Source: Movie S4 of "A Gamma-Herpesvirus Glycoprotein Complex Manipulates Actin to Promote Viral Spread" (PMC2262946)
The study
The authors infect cultured cells with MHV-68, a mouse herpesvirus, and use live and fixed imaging to examine the surface of infected cells and ask how the virus passes from cell to cell.

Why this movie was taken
It is a higher magnification view of a single long process of a live infected BHK-21 (hamster kidney) cell, taken slightly later than a wider view of the same process. The cells were infected at 1 p.f.u. per cell for 16 h with MHV-68 whose glycoprotein M (gM) is tagged with eGFP. gM is an abundant virion glycoprotein, so the green signal reports gM, and individual tagged virions can be seen by confocal microscopy; gM is also present on cell membranes. Top panel: gM-eGFP (green). Bottom panel: phase contrast of the same field. The paper calls the rounded object on the process, near the centre of the phase contrast image, an attached vesicle. One frame every 10 s, clock from 0 to 320 s. Scale bar 10 µm.

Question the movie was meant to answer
Where is the gM-eGFP signal relative to the cell process, and what, if anything, happens to its position over time?

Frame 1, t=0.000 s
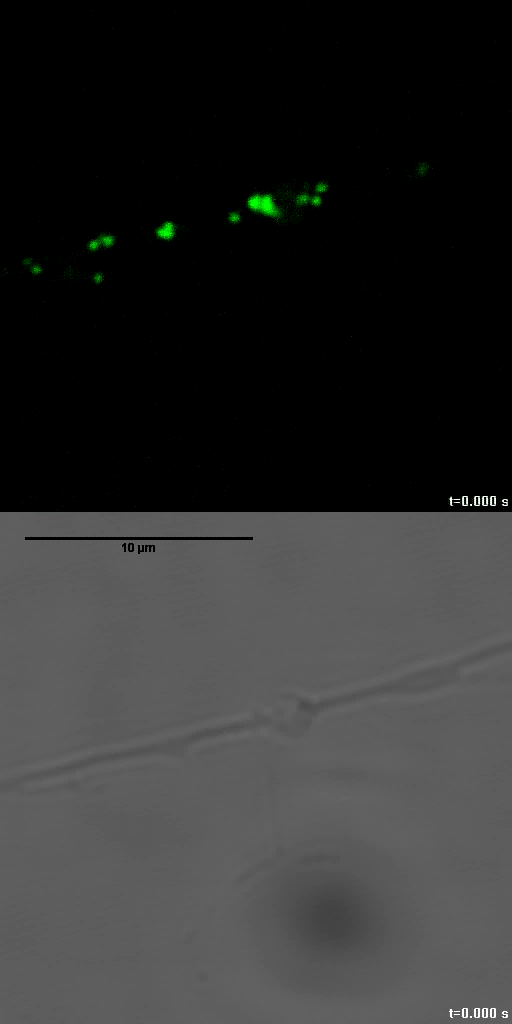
Late in its replication cycle, this BHK-21 cell is carrying gM along a slender process, either in or on it. gM is a multi-pass envelope protein. In herpesviruses generally, capsids leave the nucleus, gain their final envelope from gM-bearing cytoplasmic membranes (PMC2329910), and are released by exocytosis. Released virions can stay stuck to the surface of the cell that made them, as live imaging of another herpesvirus shows (PMC4256261). Spots on a process could therefore be enveloped virions in transport vesicles inside it, virions held on its outer membrane, or gM-rich membrane without capsids. The movie tests whether they stay put, drift, or travel along the process, as microtubule motors or actin-coupled membrane flow might drive.

At this moment gM is concentrated in discrete spots strung along the process, with almost no continuous membrane signal between them. The smallest spots are near the resolution limit, as expected for single virions, while the brighter, lobed ones are probably groups. The largest group sits at one edge of the attached vesicle, whose body carries only a faint gM haze, probably membrane gM, and smaller spots lie on its far side. One spot lies about 1.2 µm off the main shaft, beside a short fine strand in phase contrast that also carries faint gM, so it is probably on a side branch. A single frame cannot separate inside from outside, or reveal motion.

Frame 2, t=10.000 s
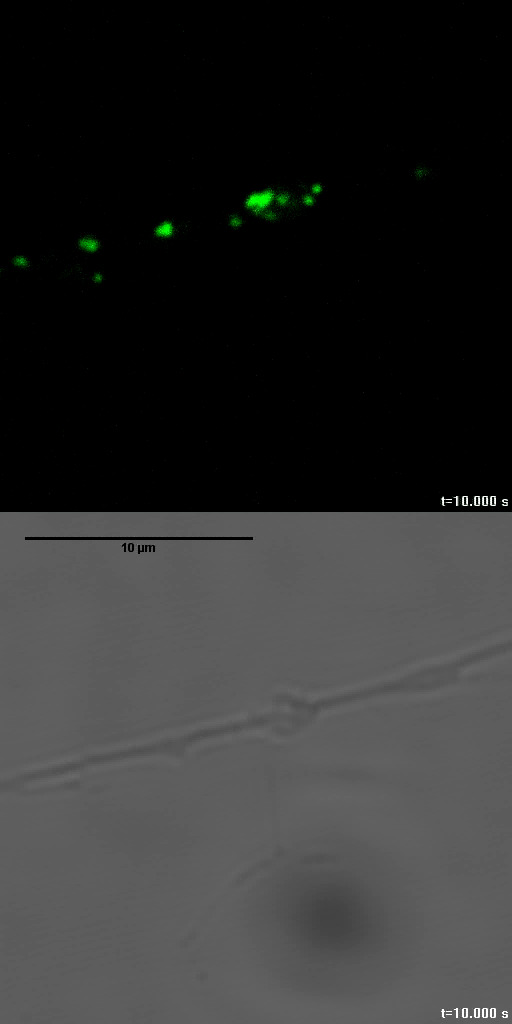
The gM spots on this process are mobile but not all moving together, and the attached vesicle is starting to deform. The spot off the main shaft holds still and the shaft itself barely moves, so a shift of the whole field cannot explain the changes. The vesicle's front extends by roughly 0.7 µm along the shaft, underneath the large gM group, while its rear stays put. On the far side of the vesicle, two spots shift about 0.2-0.3 µm toward the large group. A third has probably crossed about 0.9 µm over the vesicle to lie beside that group, although it could instead be a piece of the group. The two outlying pairs beyond the group shift about 0.5 µm the same way along the process, and each closes into one unresolved patch. An earlier, wider view of this process places that direction, called forward here, toward the frond-rich end, probably the cell body.

The large group changes shape, its tail giving way to a dim separate patch, so it behaves like a loose cluster rather than one rigid body.

These net rates, roughly 0.02-0.09 µm/s, are closer to virus carried by actin retrograde flow on other cells (about 0.02-0.08 µm/s; PMC2518865) than to herpesvirus transport on the way to exocytosis (up to 2 µm/s; PMC4256261). One interval cannot exclude jitter, focus changes or paused motors.

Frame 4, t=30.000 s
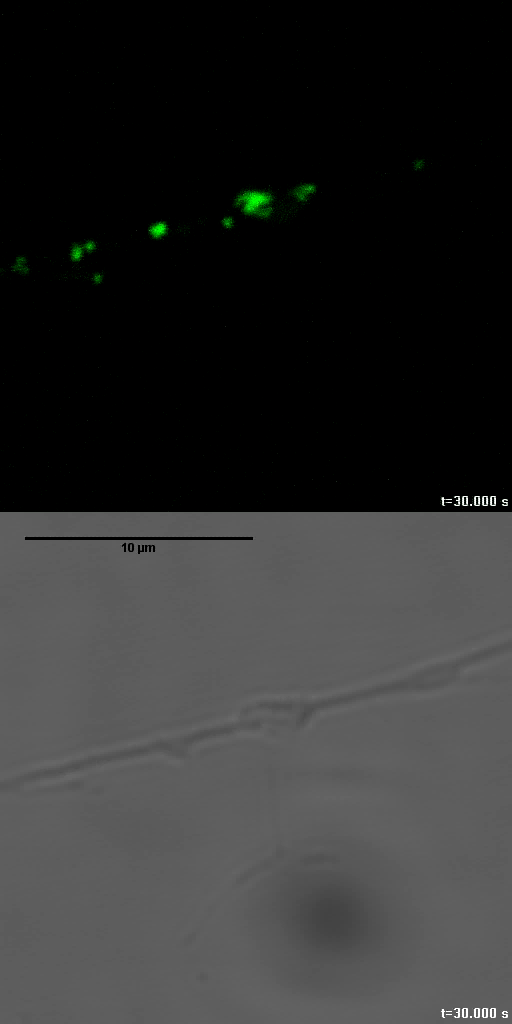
The attached vesicle and the gM cluster at its edge are shifting along the process together, and the vesicle deforms as they go. Its body stretches by about another 0.6 µm, to roughly 3 µm along the shaft, while its trailing end lags. The cluster spreads over this advancing end, and the dim patch beside it is no longer distinct. Soft membrane being pulled along the process would behave this way, probably by actin-coupled flow, though motors could also do it.

Several neighbours move the same way at different net rates, about 0.01-0.02 µm/s, slower than the first interval suggested, while the side spot stays fixed. The nearer outlying patch separates again, so it had not fused: one spot stays while its partner swings about 0.7 µm toward the shaft's other flank, then moves on about 0.4 µm. That excursion, about a shaft's width, favours an outer-surface or flexibly tethered virion, without proving either. The furthest patch dims and breaks up, possibly by leaving the focal plane.

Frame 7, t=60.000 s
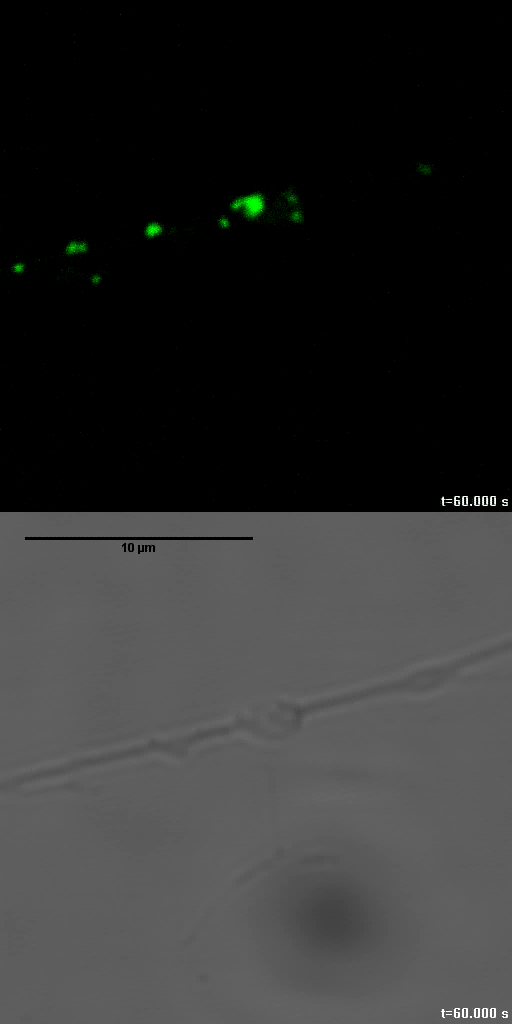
The attached vesicle's rear catches up while its front advances little, as soft membrane held or pulled at one end might. Its trailing edge advances about 0.4-0.5 µm and trailing gM moves with it, but the body shortens only slightly and keeps a drawn-out, lens-like shape, so most of the stretch persists. Two spots now lie about 0.8 µm apart across that edge, though I cannot tell whether both come from the previous trailing patch. The large cluster tightens into one bright mass with a small leading lobe.

The two spots just ahead of the cluster creep on at only about 0.005 µm/s, and the side spot stays fixed. In the nearer outlying pair, the leading spot swings about 0.4 µm toward the opposite flank and some 0.6 µm back, ending beside its partner. This second excursion strengthens the case for a tethered or surface-held virion without excluding internal movement.

The furthest patch returns as a compact spot, so its earlier break-up was probably focus or rearrangement, not loss. Behind the vesicle, a dim spot shifts backward before moving forward, so drift is not uniform.

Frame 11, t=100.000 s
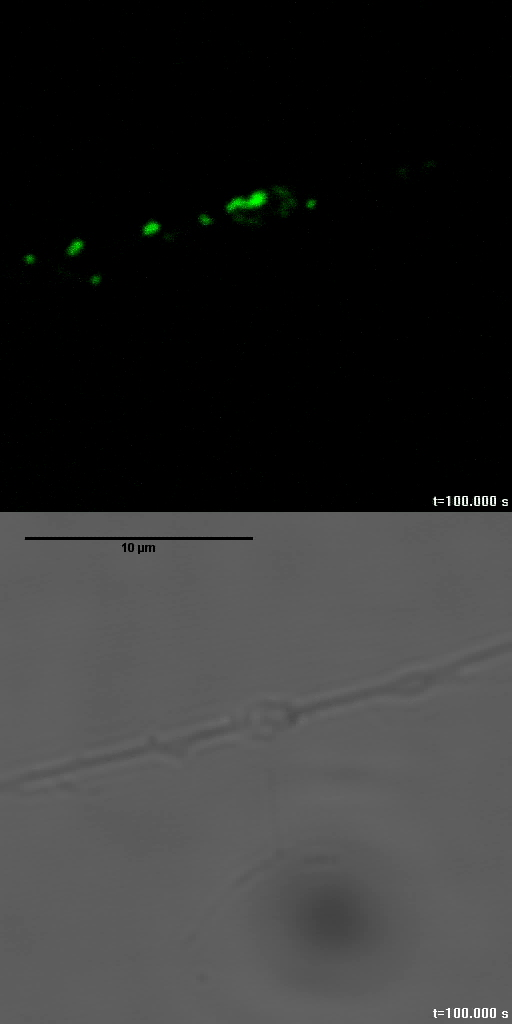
The process no longer carries its gM in one main direction, which weakens a simple one-way membrane flow. The furthest outlying spot reverses, moving about 0.6 µm toward the vesicle over 40 s. The spot just ahead of the large cluster seems to touch it near 80 s, then advances about 0.9 µm in 20 s, the faster phase. A swelling well behind the vesicle moves forward about 0.5-0.7 µm, with dim gM close by. Local bidirectional motors, separate actin-coupled flows or tethered diffusion could mix this way.

The vesicle keeps about the same elongated shape with little net advance; its bolder outline near 80 s is probably a focus change, because even the fixed side spot dims then and recovers. Its gM haze now outlines a dimmer interior, supporting membrane gM, while the cluster spreads along one flank into two joined lobes, as a loose group of virions might. One spot now sits about 0.6 µm behind the vesicle; it either slipped back or came from elsewhere. The nearer outlying pair reorients in place, and the side spot stays fixed.

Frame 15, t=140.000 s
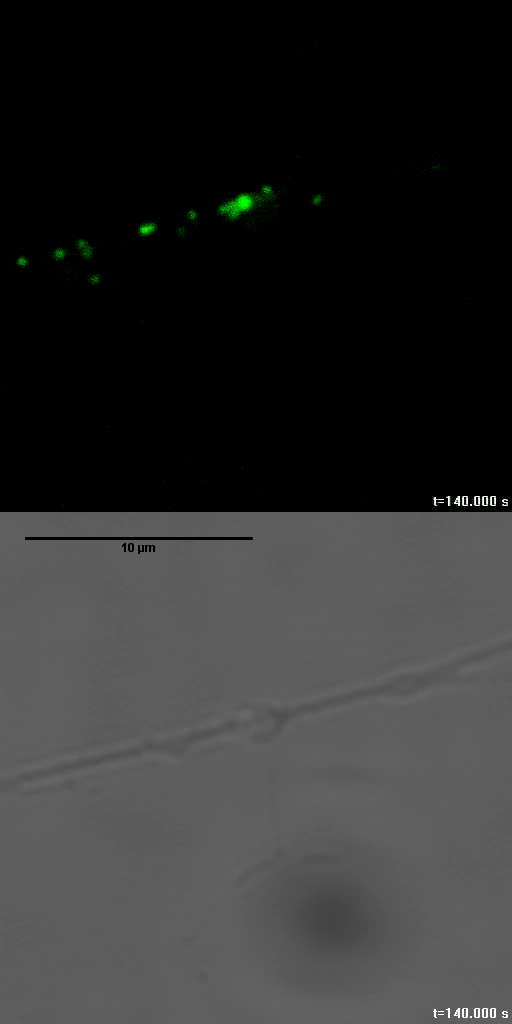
The process now carries gM both ways at once. The spot just ahead of the cluster steps forward about 0.6 µm between 110 and 120 s, then stalls. A dimmer spot near the opposite flank slips back about 0.5 µm toward the vesicle, and the spot behind the vesicle drops back about 0.3 µm. Independent local movements, driven by motors, actin or loose tethering, fit better than one uniform membrane flow.

The vesicle and cluster still creep forward together. The vesicle advances about 0.4 µm; the cluster's brightest part waits until after 130 s, then shifts about 0.4 µm. Around 120 s the cluster opens into several separate spots before closing again, the clearest sign yet of a loose group, probably of virions. A compact spot also emerges within the haze on the vesicle's flank.

The nearer outlying pair separates to about 1 µm as its leading member moves on, so these spots were not fused. The furthest spot resumes forward movement, making its earlier reversal temporary. The side spot stays fixed.

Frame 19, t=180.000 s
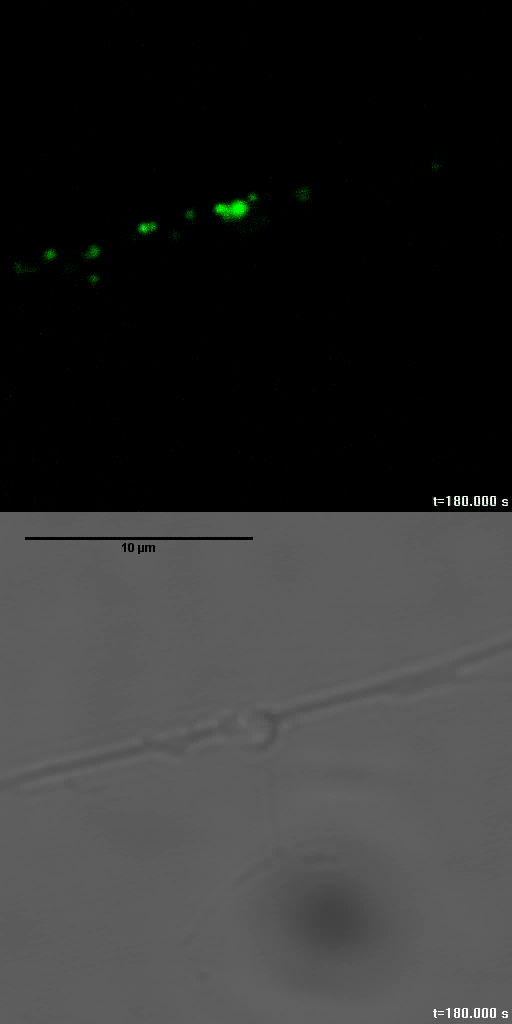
The large gM cluster comes apart and regathers in a way one rigid structure could not, strengthening the case for several loosely linked virions. Its brightest core slips back about 0.3 µm by 160 s while the leading group stays almost in place, opening a gap. Both then advance, the core by about 0.5 µm, and touch again by 180 s. The spot on the vesicle's flank meets the core, then trails it, so neighbouring gM is not carried in lockstep.

The vesicle rounds up with only slight net advance, so the core's shuttling is not simply vesicle movement. The spot behind the vesicle holds, then moves forward about 0.6 µm, mostly after 160 s, and becomes diffuse.

The nearer outlying pair widens to about 1.9 µm: its leader creeps on near 0.01 µm/s while its partner swings across the shaft and back, again suggesting tethering. The side spot stays fixed. Actin-coupled pulling or brief motor runs, with loose attachment, could both explain this.

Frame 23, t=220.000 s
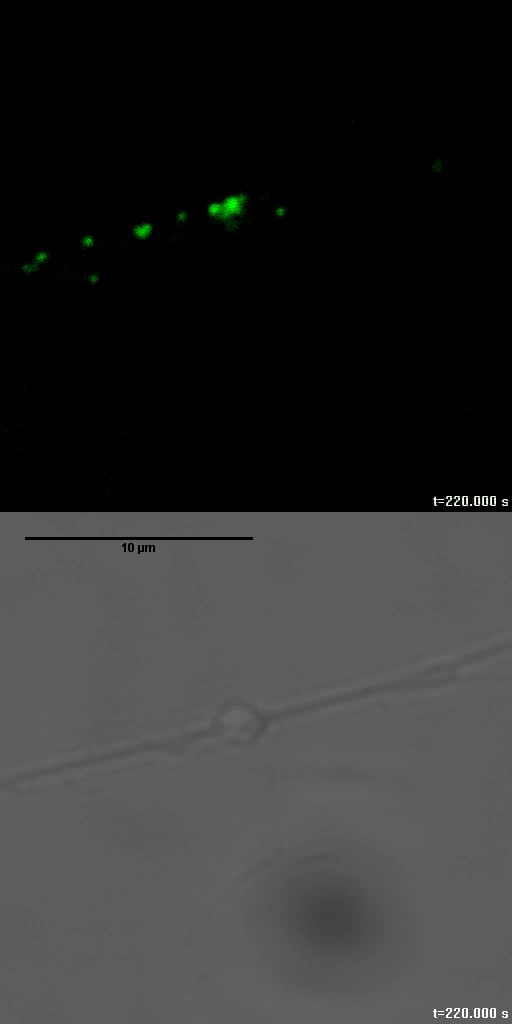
The attached vesicle becomes rounder and clearer and now lies further under the gM cluster, which covers its front half. The vesicle's rear moves forward about 0.3-0.5 µm and the cluster's core and leading lobe about 0.2-0.3 µm, so the two travel at similar rates. The vesicle's front seems to gain more, but that edge was faint at 180 s, so this is only weak evidence that its membrane slides past the bright gM. The flank spot presses against the core.

The spot behind the vesicle makes one of the larger excursions: mostly between 190 and 210 s it moves about 1.1 µm forward and crosses to the shaft's other flank, then stalls. A brief motor run or a pulse of actin-coupled flow could do this; the crossing again suits a surface-held virion.

The nearer outlying pair widens to about 2.2 µm as its partner changes flank. The furthest spot probably reverses again, by about 0.6-0.7 µm between 200 and 210 s, ending close to that pair's leader; because this patch has sometimes appeared double, a second spot coming into focus is possible. Forward movement therefore dominates but is not shared by all gM; the side spot stays fixed.

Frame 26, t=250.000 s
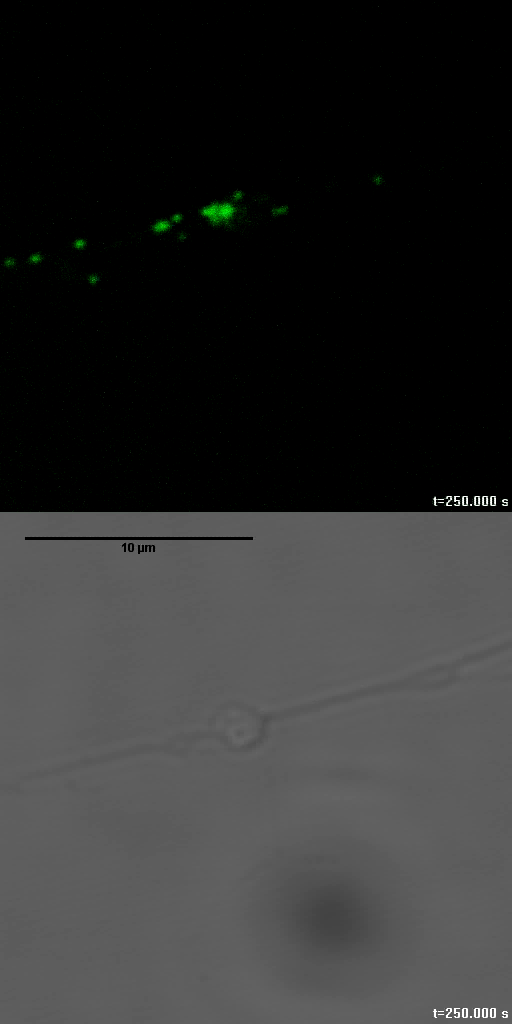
The process carries neighbouring gM in opposite directions within the same 10 s, the strongest evidence yet against one shared membrane flow. Between 230 and 240 s the bright spot ahead of the cluster runs back about 1 µm toward the vesicle, while the outlying pair's partner moves forward 0.3-0.4 µm. The reversing spot draws out, then becomes compact again, so it is probably several linked virions, though motion during the scan could smear it. A brief motor run or release of a stretched tether could drive this.

Furthest from the vesicle, gM is again seen about 0.6-0.8 µm further forward, but at 230 s a faint patch lingers where it had been, so this could be two spots changing focus as easily as one spot returning. Well behind the vesicle, dim gM almost vanishes as a spot appears about 3 µm further forward by 230 s, then stalls: either a fast, motor-like run or two different spots.

The vesicle hardly advances while the cluster gains about 0.3 µm and a small spot separates from its core, again showing loose coupling. The side spot stays fixed.

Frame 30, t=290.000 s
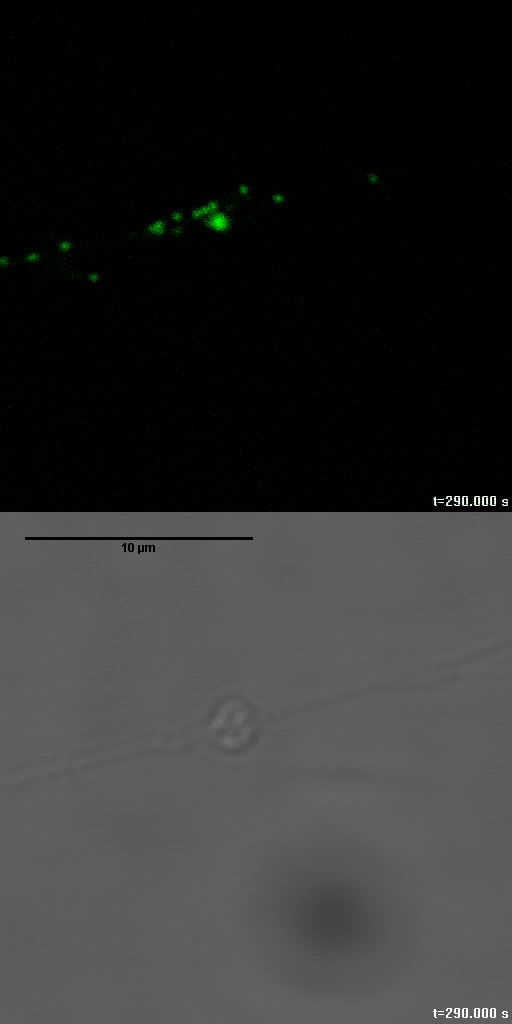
The large gM cluster now sorts into parts, showing that it is an assembly of separable gM structures, probably several virions. Its core first pulls apart into lobes by 260 s. By 290 s it is compact and about 0.5 µm toward one flank of the process, while three small spots line up on the other, probably held along the shaft. The vesicle advances about 0.3-0.4 µm and shows internal lobes as the shaft loses contrast, so a focus change may help resolve these parts.

Behind the vesicle, the elongated gM patch appears as two spots about 0.6 µm apart across the process near 270 s, then one compact spot on the opposite flank; merging or focus loss could explain this.

The outlying pair's partner advances about 0.6 µm, half of it in the last 10 s, while its leader gains only about 0.1 µm. Forward movement is again common but uneven, as actin-coupled flow with local tethering or brief motor runs could produce. The side spot stays fixed.

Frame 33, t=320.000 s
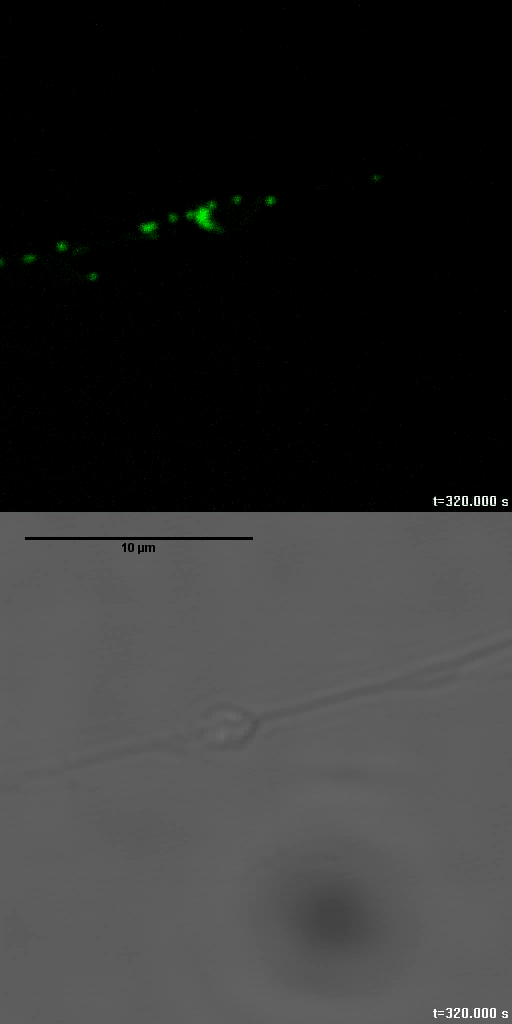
The gM cluster moves to the vesicle's leading end and changes partners, again behaving as several loosely linked structures, probably virions. Its core advances about 0.7 µm, mostly after 300 s, crosses back toward the opposite flank and joins the small spots there. The rearmost of these holds still while the foremost moves on about 0.3-0.4 µm. By 320 s the core is a crescent curving around the front of the vesicle, suggesting gM held on its surface. The vesicle's rear advances only slightly and its outline looks narrower, mainly because the shaft is coming back into focus.

The two spots behind the vesicle advance about 0.3 µm, and a faint gM patch ahead probably runs about 1.3 µm in 10 s, fast enough for a motor or surface-flow pulse. The side spot stays fixed.

Over the movie, gM travels along the process mainly one way, with pauses and reversals. An earlier, wider view of the same process puts the frond-rich, gM-bright end, probably the cell body, ahead of this movement and the curled free tip behind it, so the net transport is inward. Inward actin-coupled surface transport with tethering fits; whether the gM is inside or outside remains unresolved.

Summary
At 16 h after infection this BHK-21 cell carries gM along a thin process as separate spots and a larger cluster, with only faint membrane-like signal on the attached vesicle. Most gM, together with the vesicle, travels the same way along a nearly stationary shaft. An earlier, wider view of the same process (Movie S3) shows gM-bright fronds, probably the cell body, ahead of this movement and the curled free tip behind it, so net transport is inward. Between 0 and 320 s the vesicle moves about 2.5 µm and the cluster about 2.6 µm, averaging near 0.01 µm/s. The outlying pair advances about 2-3 µm and separates. Movement is uneven: the vesicle stretches to about 3 µm by 30 s and rounds up only gradually, mostly between 100 and 180 s; individual spots pause or swing across the shaft, and at 230-240 s one runs back while another advances. The cluster loosens near 120 s, splits near 160 s, sorts into parts by 290 s and curves around the vesicle's front by 320 s, as several linked virions probably would. Inward actin-coupled surface movement with loose tethering fits best, though the average is slower than the 1-5 µm/min of actin retrograde flow reported on other cells, where viruses ride outside the membrane (PMC2518865); brief microtubule-motor runs remain possible.

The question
The movie answers partly. It clearly shows where gM is at the light-microscope scale: in discrete spots along the process, clustered at the front of the vesicle (0-320 s). It also clearly shows net movement: comparing 0, 60, 140, 250 and 320 s, vesicle and cluster advance past a stationary strand beneath the process, while the side spot shifts only about 0.2 µm. Reversals at 100 and 240 s show that transport is not uniform. The wider view gives the direction, toward the probable cell body. Flank-crossing and the crescent at 320 s suggest gM outside the process but do not prove it. Total gM signal falls by nearly half, but the fixed side spot dims too, so bleaching and focus could account for much of this; it does not show release. Virion identity, the driving force and transfer to another cell are not shown.

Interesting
1. The gM cluster stays over the vesicle's front half throughout, despite rearranging. It might mark where the vesicle couples to the transport machinery, or simply be trapped there. Seeing it: high confidence; coupling: low. Laser-ablating the cluster, or imaging labelled actin during latrunculin, blebbistatin or nocodazole treatment, would test this.

2. Neighbouring gM spots reverse independently (clearest at 240 s), so each may have its own link to the cell. This differs from papillomavirus particles on HeLa-cell protrusions, whose directed runs shared one speed on a given protrusion (PMC2518865). Independent movement: high confidence; separate links: moderate. Faster imaging with a capsid label and an antibody to a surface-exposed virion glycoprotein, applied without permeabilisation, would distinguish surface virions from internal vesicles.

3. The side spot stays almost fixed as nearby gM advances. It lies beside a fine strand, so it could be a virion on an inactive side branch or one stuck to the substrate. Immobility: high confidence; cause: low. Correlative electron microscopy could locate it; following it longer, with a membrane dye, would show whether it ever joins the flow.

